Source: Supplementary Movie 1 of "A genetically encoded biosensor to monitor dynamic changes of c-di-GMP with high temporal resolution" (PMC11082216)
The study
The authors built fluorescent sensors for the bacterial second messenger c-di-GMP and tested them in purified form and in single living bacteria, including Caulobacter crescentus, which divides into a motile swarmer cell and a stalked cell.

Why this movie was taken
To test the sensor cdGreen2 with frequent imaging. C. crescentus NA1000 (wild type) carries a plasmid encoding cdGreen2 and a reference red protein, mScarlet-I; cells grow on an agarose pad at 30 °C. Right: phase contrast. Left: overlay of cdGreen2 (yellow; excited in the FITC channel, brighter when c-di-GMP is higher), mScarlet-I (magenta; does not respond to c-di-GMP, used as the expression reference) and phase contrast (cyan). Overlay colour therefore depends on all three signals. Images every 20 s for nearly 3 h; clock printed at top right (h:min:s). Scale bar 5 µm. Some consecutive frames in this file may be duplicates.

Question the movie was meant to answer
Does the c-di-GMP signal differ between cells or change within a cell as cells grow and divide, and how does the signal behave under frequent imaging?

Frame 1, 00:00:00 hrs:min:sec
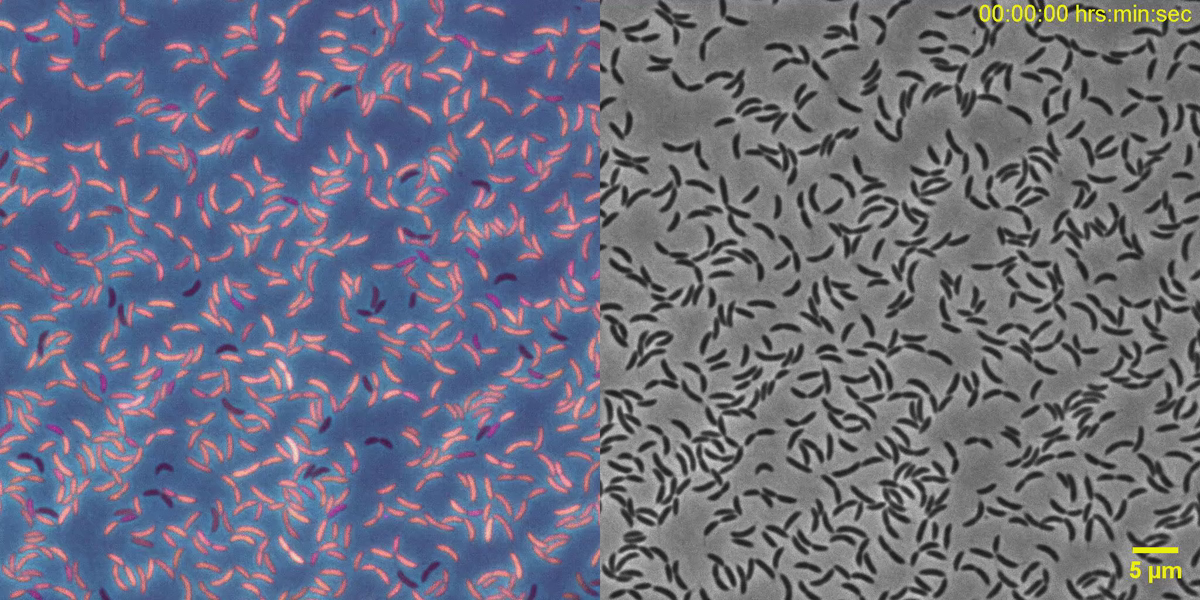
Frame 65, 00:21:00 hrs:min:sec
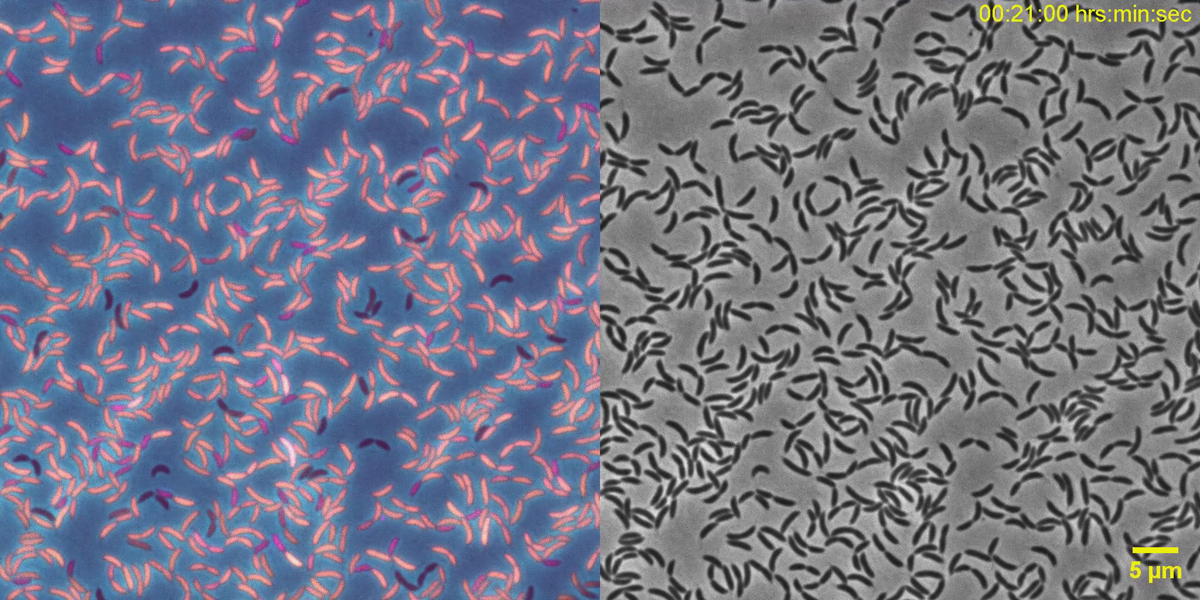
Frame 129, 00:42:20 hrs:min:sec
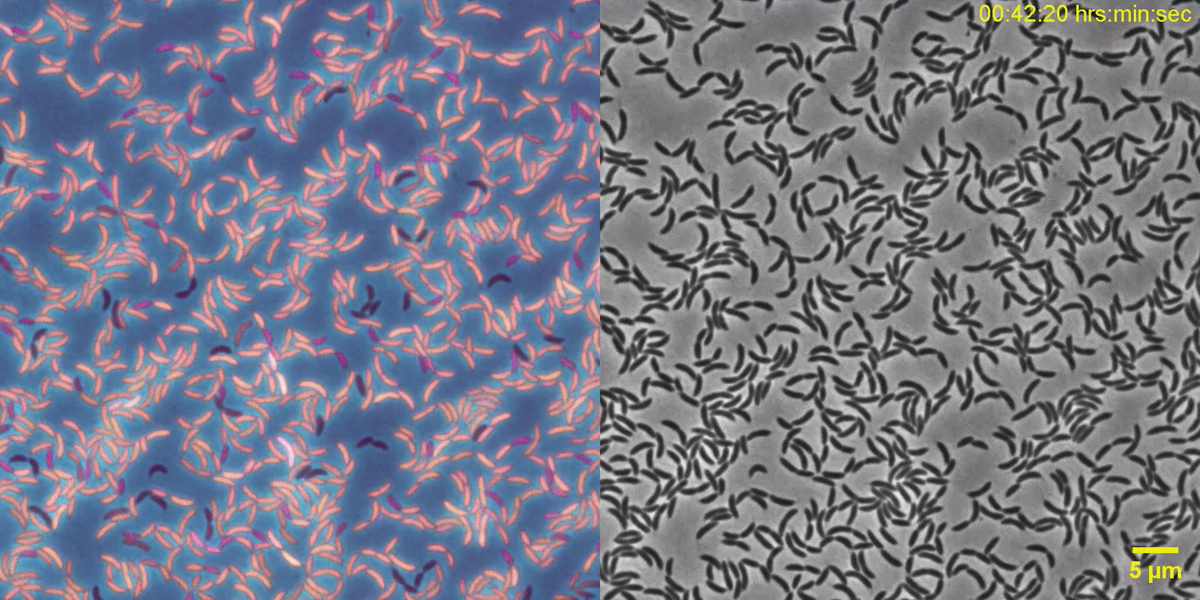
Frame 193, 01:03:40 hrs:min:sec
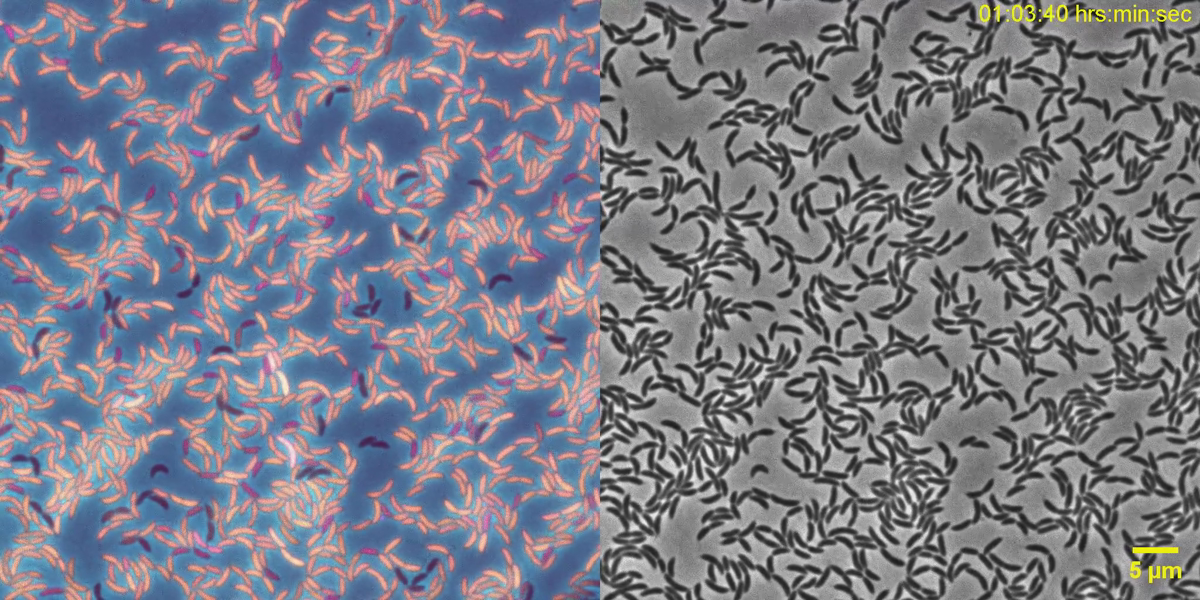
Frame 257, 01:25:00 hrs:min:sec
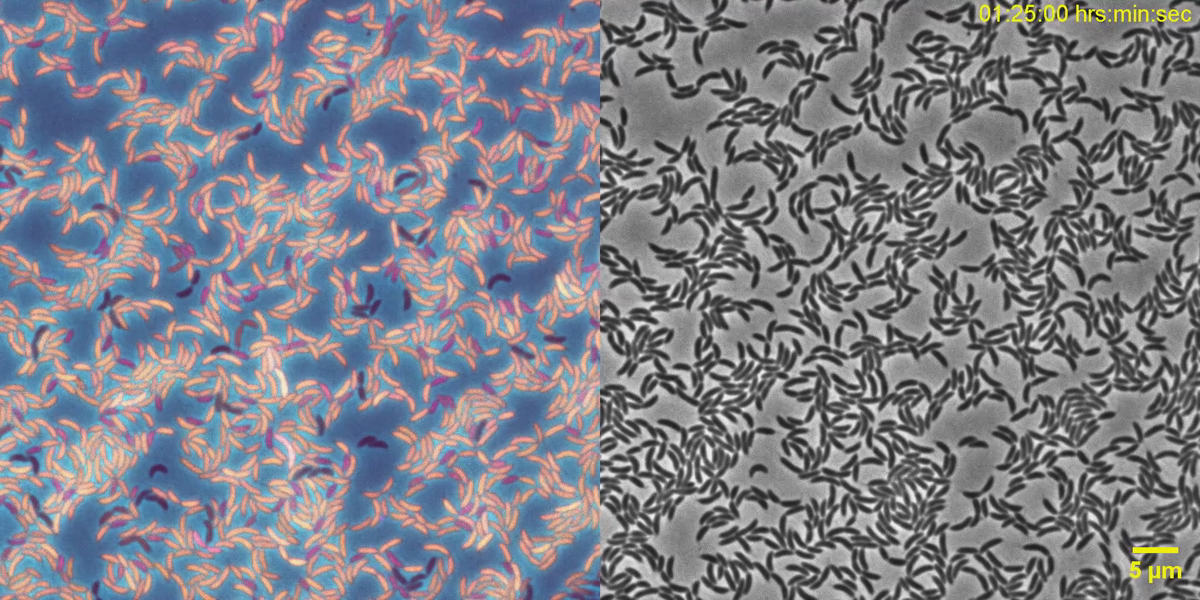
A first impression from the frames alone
The low-cdGreen2 phase lasts about 11 minutes, much less than the usual swarmer period. Frames: tracked episodes stay low for about 11 minutes (middle half 8 to 14), and the duration looks similar early and late. Established: isolated swarmers need roughly 40 minutes to differentiate in rich liquid, and surface contact that obstructs pili or flagella can raise c-di-GMP in Caulobacter. Inference: either the sensor reports an early step in a multi-step c-di-GMP rise, well before stalk formation and replication, or being held under agarose shortens the swarmer phase. Sensor affinity could also place its threshold early. If low-phase length is set by surface contact, these dips measure surface sensing as well as the cell cycle.

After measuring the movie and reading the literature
Eleven-minute dip is the paper's twenty-minute trough
Newborn swarmer cells do show a brief drop in the c-di-GMP signal, but "11 minutes" is only the lower part of the roughly 20-minute dip the authors already plotted, and nothing in the movie shows that contact with the pad shortens it.

No liquid time-lapse, surface-sensing mutant movie or replication marker is available, so the cause of the dip's length cannot be tested here. What can be tested is the number.

When Caulobacter divides, the swarmer daughter loses its c-di-GMP signal and later regains it. The first reader saw it low for about 11 minutes and, against a swarmer stage of about 40 minutes in liquid, proposed an early-threshold sensor or shortening by surface contact.

The dips are real. After unmixing and registering the overlay, 479 of 640 followed low episodes gave a complete dip. cdGreen2 falls to 0.42 of its flanks while the reference protein does not fall, in 479 of 479. A fixed threshold at half the typical signal gives 10.7 min, IQR 8.3-13.2, the reader's value. But the same dips last 10 min at 20% recovery, 14 at half depth and 17 at 80%; the mean profile is 21 min wide at 90% recovery. At half depth only 96 of 479 are 11 min or shorter. Duration rises slightly during the movie, contrary to "similar early and late" read strictly.

The authors plot this event: Fig. 3i marks 20.3 min for 96 cells, and their wild-type average in Fig. 4c has a half-depth width near 14 min by eye. So "11 minutes" is a low cut through a published trough. Against a perfect match, 338 of 479 episodes are under 20 min even at 80% recovery, and none reaches 40 min; the dip is shorter than the liquid differentiation time, though these are different endpoints.

For surface contact, published figures lean against a large effect. Without DgcB, the cyclase tied to mechanical cues, the dip on the pad is only slightly wider. In liquid, about 3% of wild-type cells are low, where I would infer about a quarter for a 40-min phase; gate and doubling time make this approximate. Pilus-driven routes remain open. Crowding did not track dip length, a weak test since every cell touches the pad.

An early-step readout is plausible from published work on a gradual rise, but replication was not imaged. A sister-timing estimate, near 27 min, was only modestly above a shuffled null and is not relied on. Sensor release can move edges by minutes only.

Conclusion: a correct low-threshold measurement of a known trough, scored low.

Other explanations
1. The sensor reports an early step of a multi-step rise (about 40% that recovery precedes replication; compatible with the best explanation). For: Kd about 1.2 µM; published gradual rise with ShkA-TacA before CckA/PopA. Against: abrupt 2-min rise. SpmX co-imaging places the low phase in the swarmer stage but does not time replication. Untested: no replication marker.
2. Surface contact shortens the low phase (about 10% for a large effect). For: surface contact is reported to shorten the swarmer stage. Against: in the source paper, deleting DgcB, the cyclase linked to mechanical cues, leaves a clear dip on the pad, half-depth width about 16 min versus about 14 by eye, n=50 and 108 pairs; liquid cultures by flow cytometry have only about 3% low-c-di-GMP NA1000 cells, whereas a 40-min low phase with a ~90-min doubling would predict about a quarter (inference; depends on gate and assumed doubling). Crowding did not track width, a weak proxy. NA1000 lacks holdfast, which does not abolish sensing. The DgcB result does not exclude pilus-PleC/PleD routes.
3. Sensor lag (about 5%): half-life 1.38 min can shift edges by minutes only.
4. Display, focus or expression artefact (under 3%): the reference protein does not dip in 479 of 479.

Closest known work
PMC11082216 (source, opened): the same dip, sensor and interval, given as 20.3 min; only the level of the cut differs. Left as new: per-cell widths at several levels, nothing biological.
PMC11474046 (opened): G1 by MipZ-eYFP on 0.3% agarose pads, ~20% of the swarmer cycle; no c-di-GMP readout.
PMC7010744 (opened): gradual c-di-GMP rise times ShkA-TacA before S phase; covers the early-step idea; no cdGreen2.
PMC3764195 (opened): c-di-GMP in synchronised populations, 20-min resolution, modelled for single cells.
PMC10790692 (opened): says surfaces shorten the swarmer stage and isolated swarmers need ~40 min; cites Snyder 2020 and Del Medico 2020.
PMC6581867 (opened): surface contact triggers c-di-GMP within seconds.
PMC12607857 (opened): surface contact hastens differentiation; NA1000 lacks holdfast.
PMC7395532 (Snyder 2020): tried, not in the open collection.

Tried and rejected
Whole-field phase segmentation failed in crowded regions; local tracking was used. Crowding as a proxy for contact: no correlation. The proximity "clock" (peaks near 80 and 106 min, 97 source dips) was tested against shuffled source times: only modest excess, and many windows are filled by chance, so it was withdrawn from the main argument. Most eye-followed lineages were ambiguous; only one (y88 x90; about 80 and 102 min) was readable. First widths used cdGreen2 alone; repeating with the mScarlet-I ratio changed medians by 1 min or less. "Constant duration" was not accepted outright.

